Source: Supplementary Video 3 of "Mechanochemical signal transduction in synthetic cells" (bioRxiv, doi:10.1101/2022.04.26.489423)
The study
The authors build cell-free synthetic cells from giant unilamellar vesicles (GUVs, lipid-membrane compartments) enclosing DNA filaments that mimic a cytoskeleton. DNA origami signalling units (DOSUs), cylinders with cholesterol tags for membrane insertion, are added from outside. They carry biotin, so streptavidin can be used as an external stimulus to link them, and are designed to bind the filaments inside.

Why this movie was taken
It accompanies the experiments on mechanical coupling between DOSUs and filaments. It is a colour-coded confocal z-projection of Cy3-labelled DNA filaments (561 nm excitation) in a GUV with DOSUs. The legend does not say what the colours encode (probably depth) and lists no DOSU or membrane channel. The text cites the movie for the streptavidin condition, but the legend does not state the treatment. No clock or frame interval is given, so successive frames may be views or planes of one stack rather than time. Scale bar 10 µm. The first and last frames are text title cards, not data.

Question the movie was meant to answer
How are the DNA filaments distributed in three dimensions within the GUV?

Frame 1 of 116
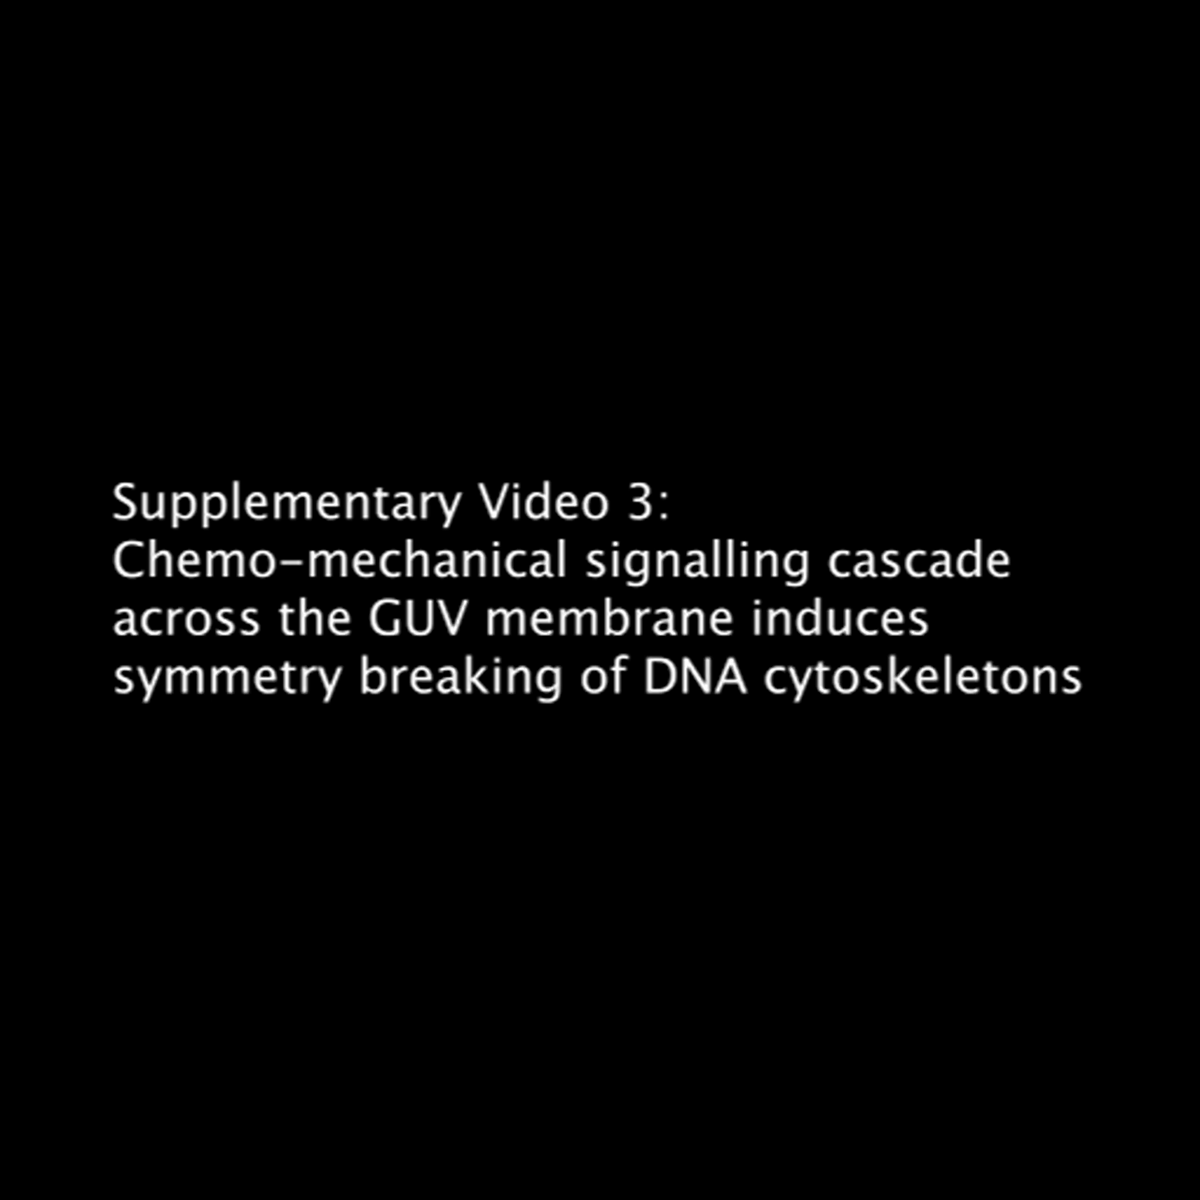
The system is a synthetic cell with no proteins of its own: a giant lipid vesicle whose membrane encloses Cy3-labelled DNA filaments that stand in for a cytoskeleton. DNA origami signalling units, added from outside, anchor in the bilayer through cholesterol tags, which shelter in its hydrophobic core. By design, each unit displays biotin for streptavidin and also binds the filaments inside, so it should act rather like a receptor coupled to the cytoskeleton. Streptavidin has four biotin sites, so it can cross-link neighbouring units; if those units hold filaments, clustering in the fluid membrane should gather the filaments too, turning an even distribution into a lopsided one. Without such coupling, filaments would probably spread through the lumen by thermal motion, unless bundling or attraction to the membrane gathered them.

The movie probes where the filaments lie in three dimensions: throughout the lumen, around the membrane, or concentrated on one side. Only Cy3 filaments are reported, so the membrane and signalling units must be inferred.

The vesicle's state is still unknown, because this frame is a title card. Its wording, that signalling across the membrane "induces symmetry breaking of DNA cytoskeletons", is the authors' conclusion, which the filament distribution has yet to support.

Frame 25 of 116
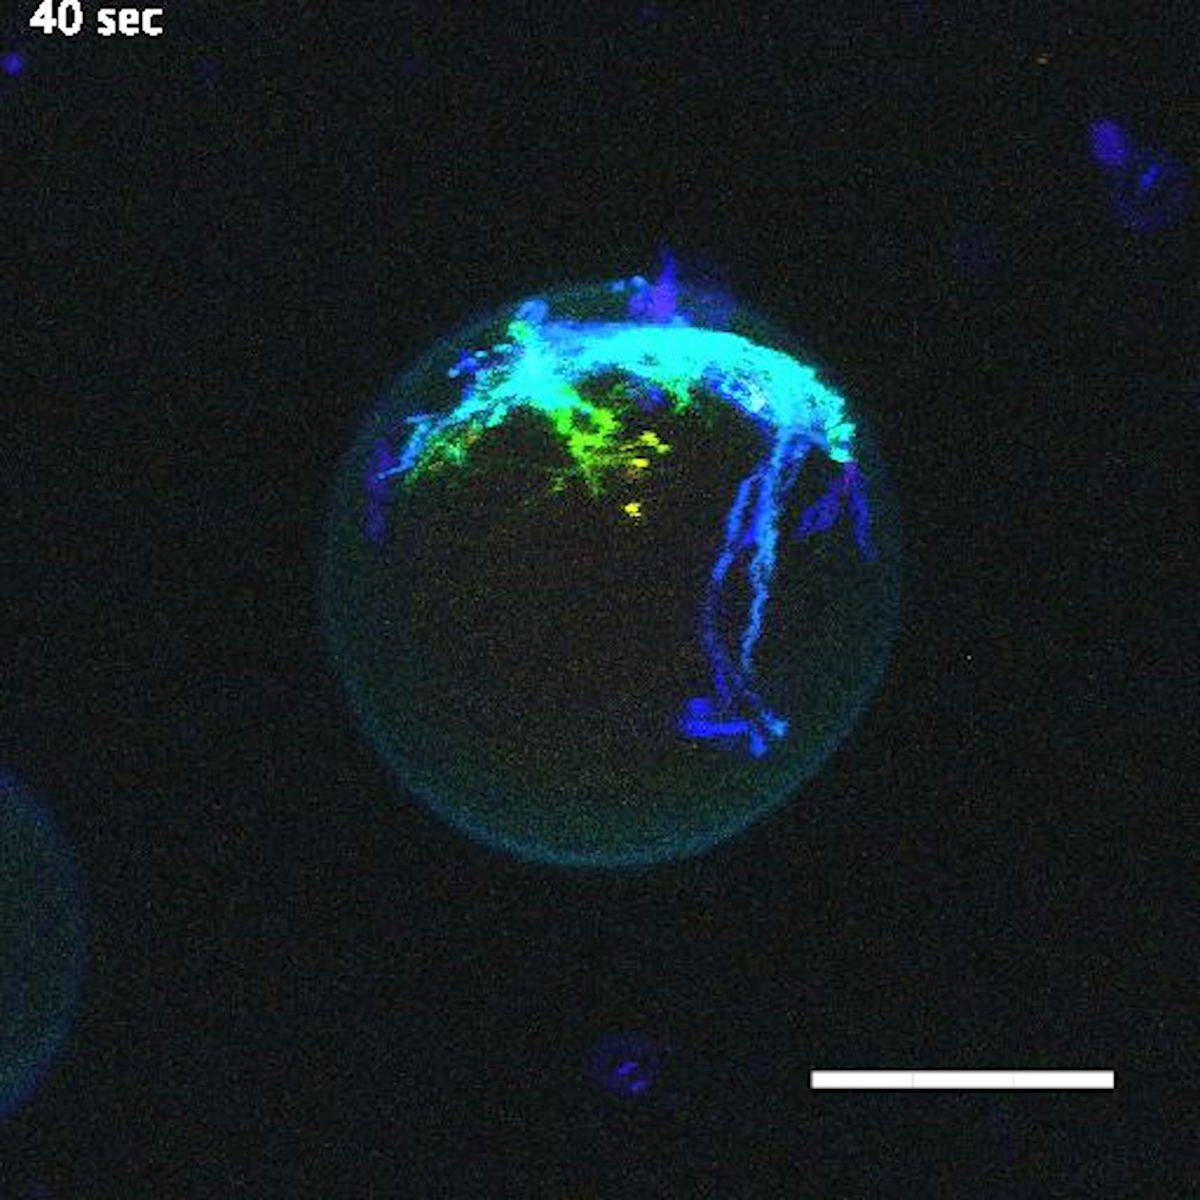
The DNA filaments are already strongly lopsided in this first view of the vesicle, which is about 19 µm across. Most of the Cy3 signal forms a dense, curved mat on one side, its middle about 2 µm inside the vesicle outline, while the opposite half holds less than a tenth of the filament signal. Finer strands branch from the mat, and two long cables run toward the far side. The depth code, if that is what it is, changes along these branches, so the network probably spans several levels rather than lying flat.

The cables run for about 10 µm and look 0.4–0.8 µm wide. A single DNA filament is only about 15 nm across (PMC9134502) but would still blur to a few tenths of a micrometre, so the cables are probably bundles, though width alone cannot count their filaments. Linked signalling units could hold such bundles to one side. Bundling could also do it alone: in related vesicles, crowding agents bundle the filaments and condense them at the vesicle's edge (PMC9134502). There is no earlier image of this vesicle for comparison. The membrane remains round, so the network is not visibly deforming it.

The frame carries a clock reading 40 s, so this is a time series and later changes can be read as motion.

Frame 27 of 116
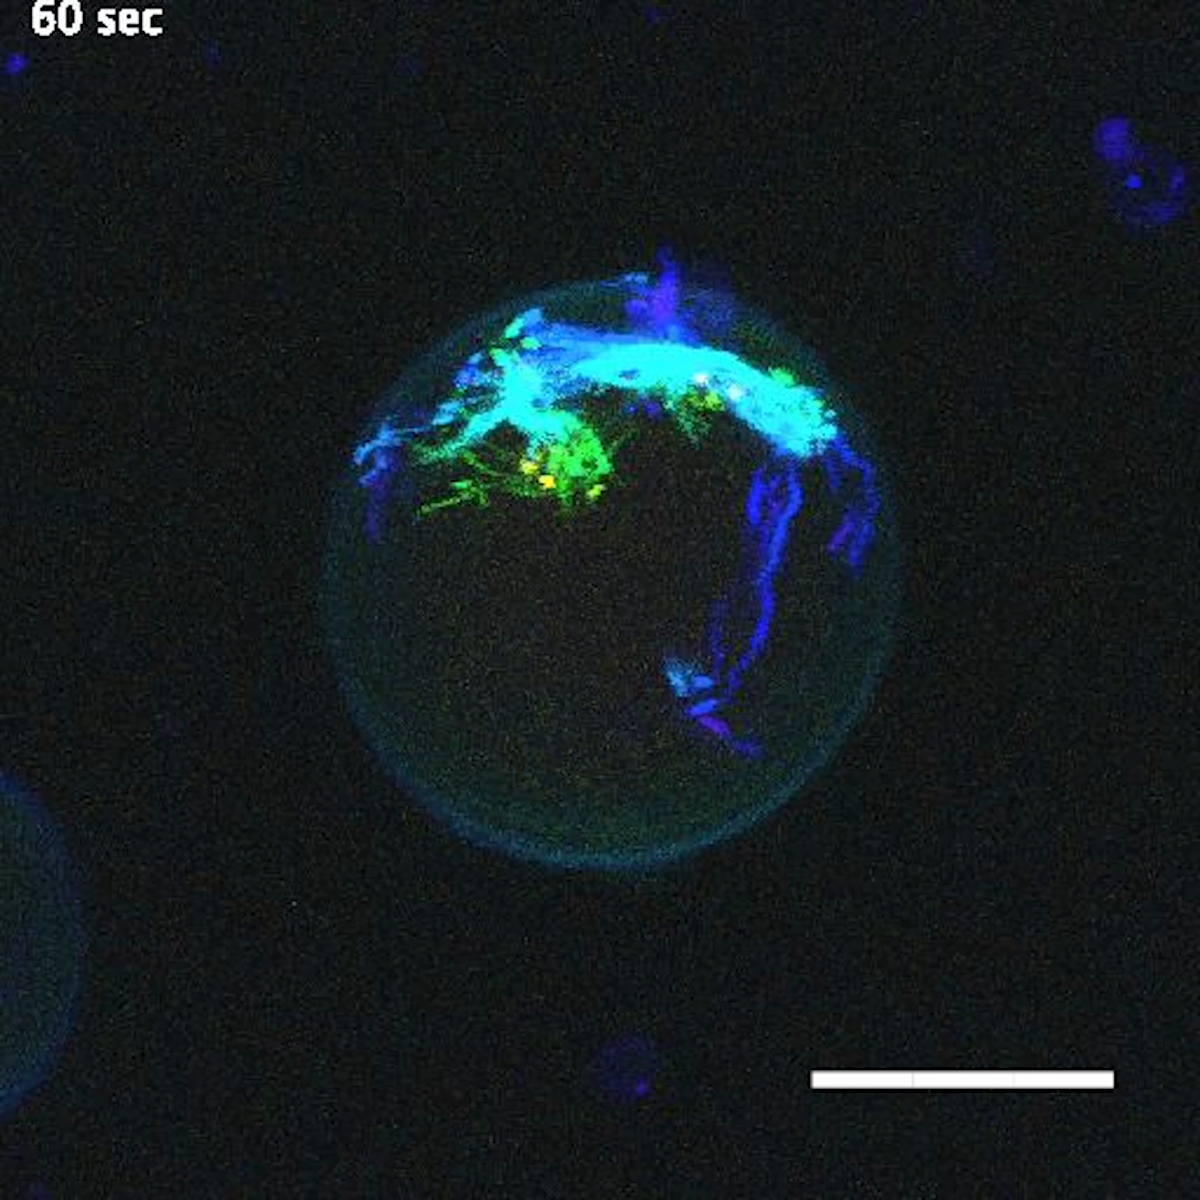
The filament network keeps its lopsided layout over these 20 seconds, while its looser parts keep moving. The dense mat stays on the same side of the vesicle and the opposite half remains nearly empty. The two long cables bend and lie closer together, and their far ends shift by a micrometre or two. The cables' depth code also changes, so they probably swing in depth as well. Fine branches beside the mat regroup into a rounded tuft with strands fanning outward.

With no motor proteins reported, thermal motion is the likeliest driver: thin, free bundles fluctuate readily, whereas a thick, entangled mat moves little. Attachment to linked signalling units could also hold the mat, but its size alone might explain its steadiness. The broken pieces at the cable ends probably reflect movement while successive depths were scanned, rather than severing. The asymmetry is being maintained here, with no clear sign of further gathering.

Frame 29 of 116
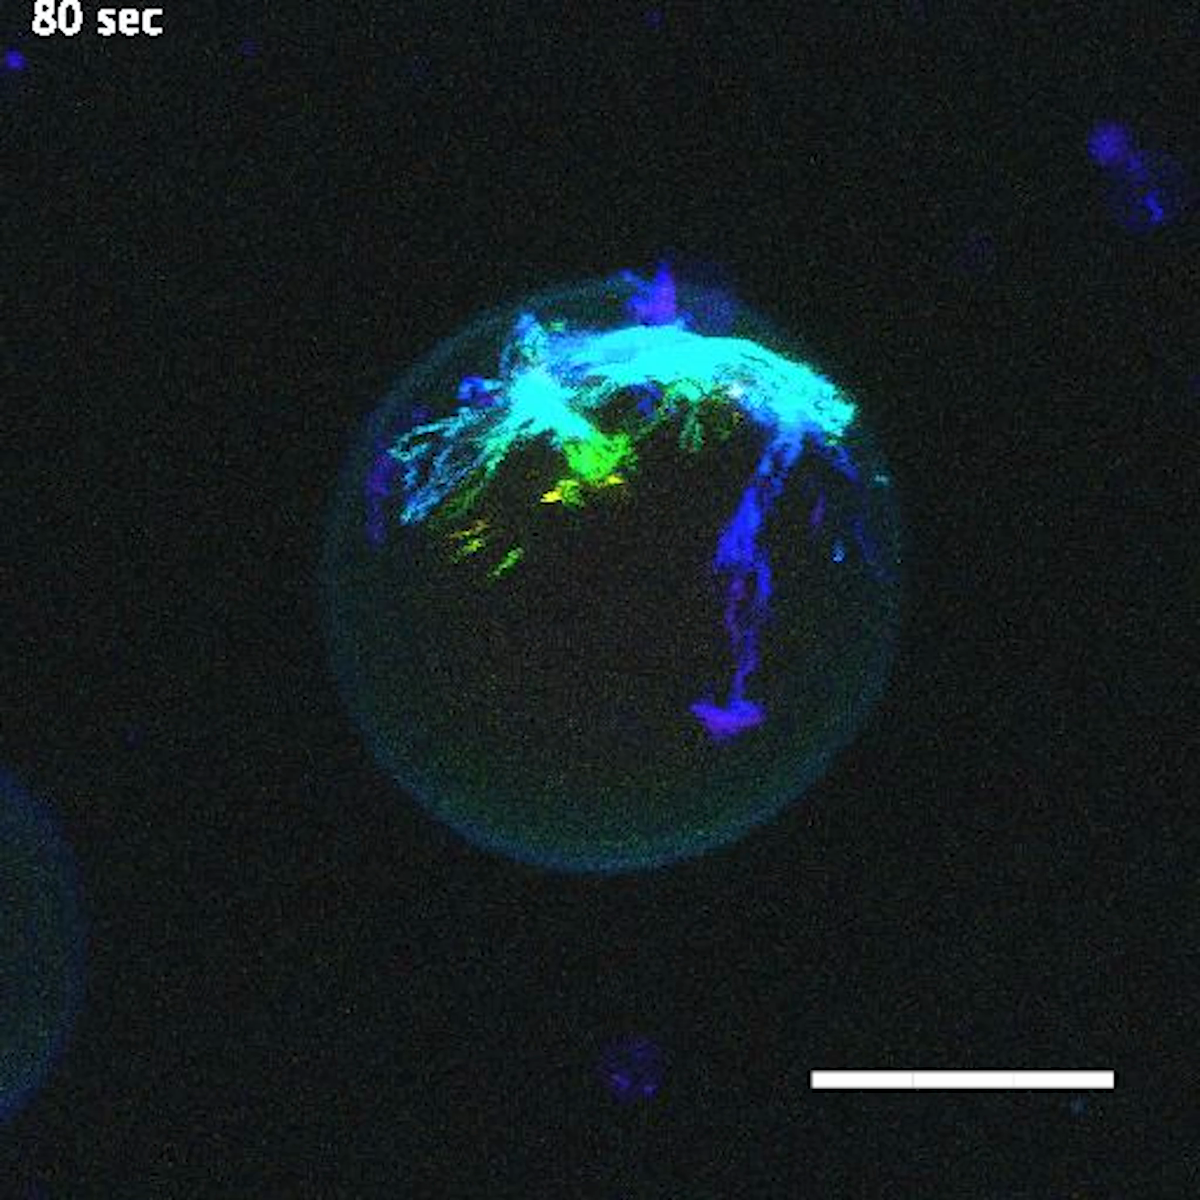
The loose ends of the filament network keep rearranging over these 20 seconds while the dense mat holds its side of the vesicle. The two cables now run together near the mat as one thicker strand, split lower down, and meet again at a single compact foot. They may be zippering into one bundle, as filaments that attract each other sideways would, but at similar depths they could simply overlap in projection.

The pieces at the cable tips have given way to that continuous foot, which supports the view that motion during scanning, not severing, broke them up. New short streaks beside the tuft probably have the same cause. The tuft itself looks more compact, and strands at that end of the mat fan out toward the membrane, with a changed depth code.

The mat's other end shifts by less than a micrometre toward the membrane, so it is not rigidly fixed. This still looks like thermal reshuffling within a lasting asymmetry, and cannot tell membrane anchoring from bundling alone.

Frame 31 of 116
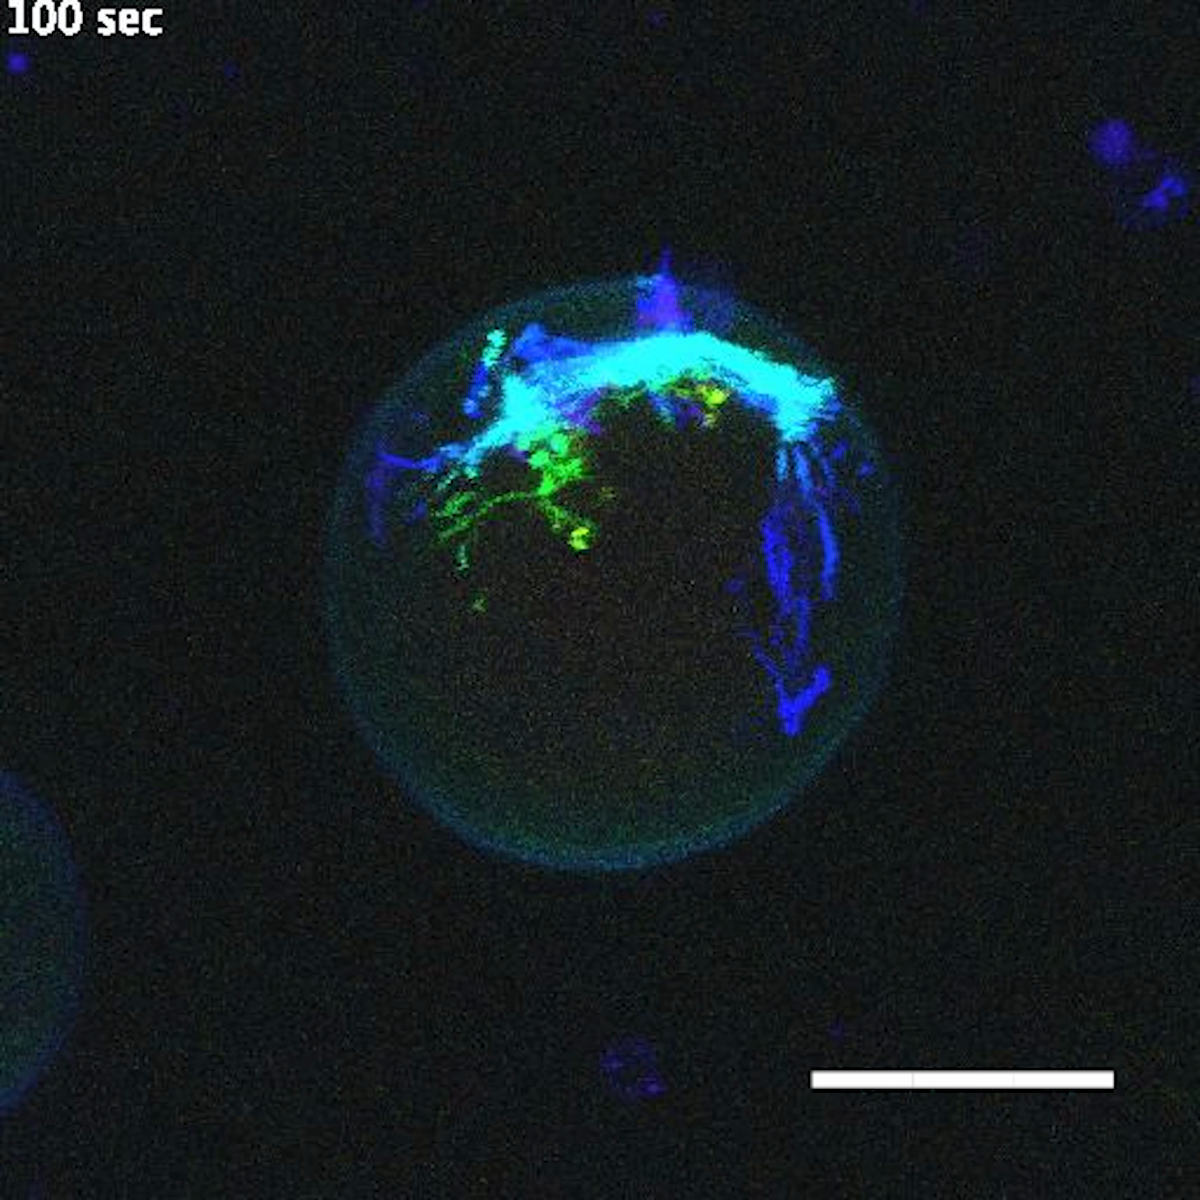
The filament network loosens at its edges here, which argues against the cables having zippered together for good. Where they left the mat as one thick strand, at least three separate strands now emerge. Overlap in projection, or weak and reversible sideways binding, fits better than permanent bundling. Their shared foot has swung about 2 µm toward the nearby membrane and opened into a fork, while the depth code shifts slightly, so the far end is probably not firmly anchored.

The compact tuft also opens into branched strands with knobbed tips, and the fan beside it narrows into a thin arm reaching the membrane.

The mat's end near the cables drifts back from the membrane, undoing its earlier outward shift, as expected of a fluctuating bundle rather than one being steadily pulled. A small spike at the vesicle edge stays put; its depth code differs from the nearby rim's and is close to that of small vesicles outside, so it probably lies outside the membrane. The one-sided layout persists without further gathering.

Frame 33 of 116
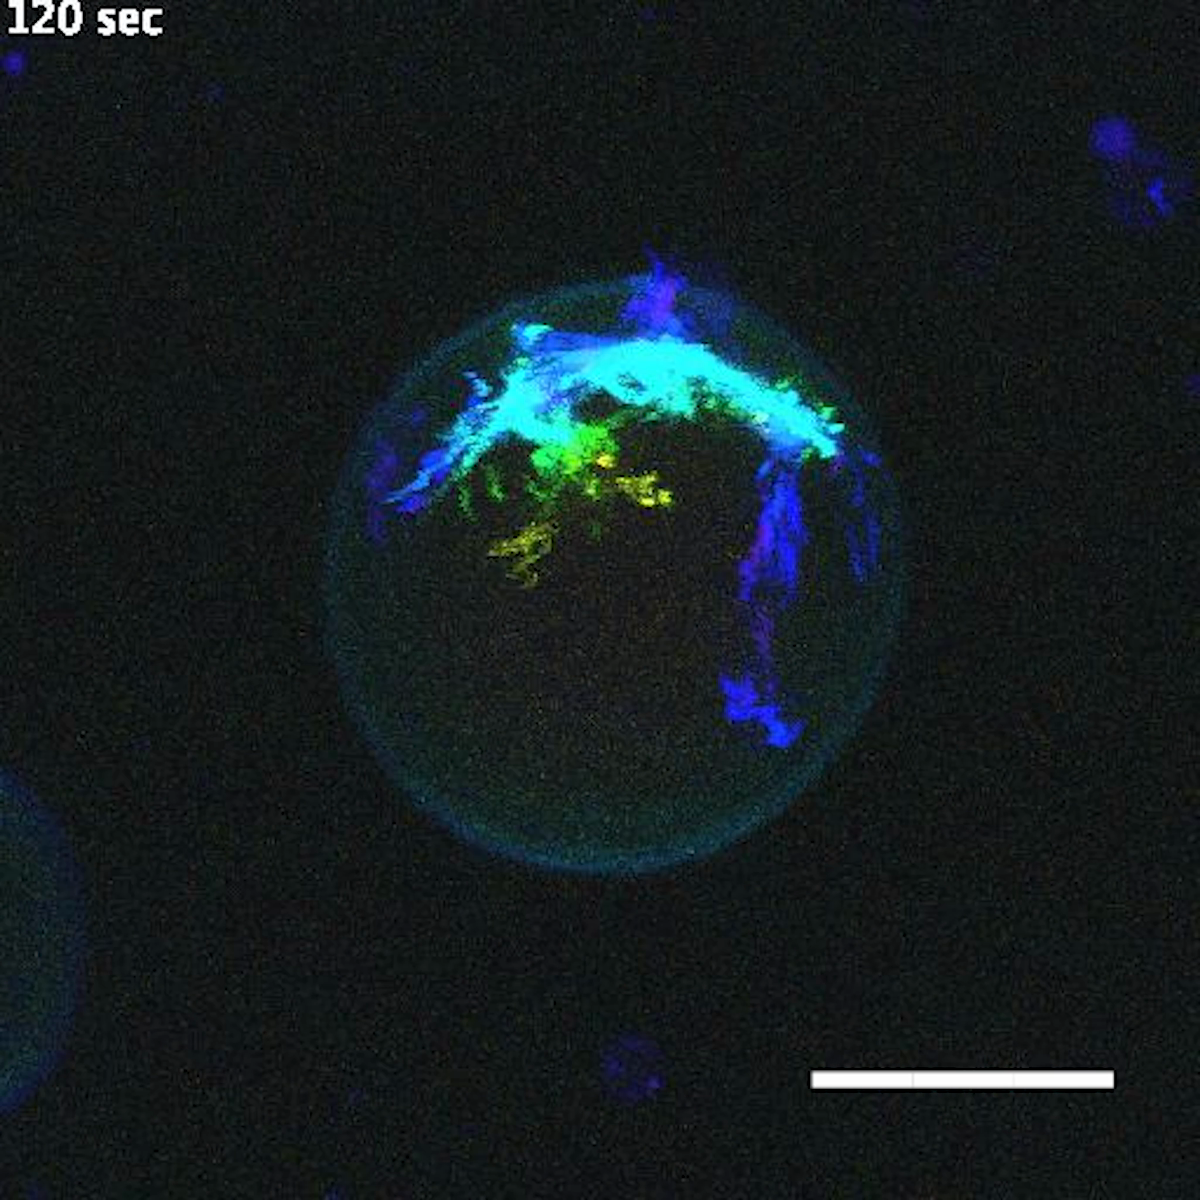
The filament network flexes as a linked but pliable body here, and even the dense mat changes shape. Its cable-side end dips by 1–2 µm, its other arm straightens and thickens toward the membrane, and a gap opens beside the tuft. The mat is therefore less rigid than its steady position suggested, perhaps because its bundles are loosely cross-linked or entangled.

The cable strands gather again into one column while a separate pair lies nearer the membrane, and their foot swings about 1 µm inward, reversing part of its earlier drift. This back-and-forth supports thermal motion over a sustained pull. The tuft's branched arms give way to two patches with a changed depth code; they probably swung in depth and look detached because they moved during scanning.

The spike at the vesicle edge now leans, so only its base may be held; its tip still projects beyond the faint outline, suggesting material outside or a small membrane protrusion. The overall asymmetry persists.

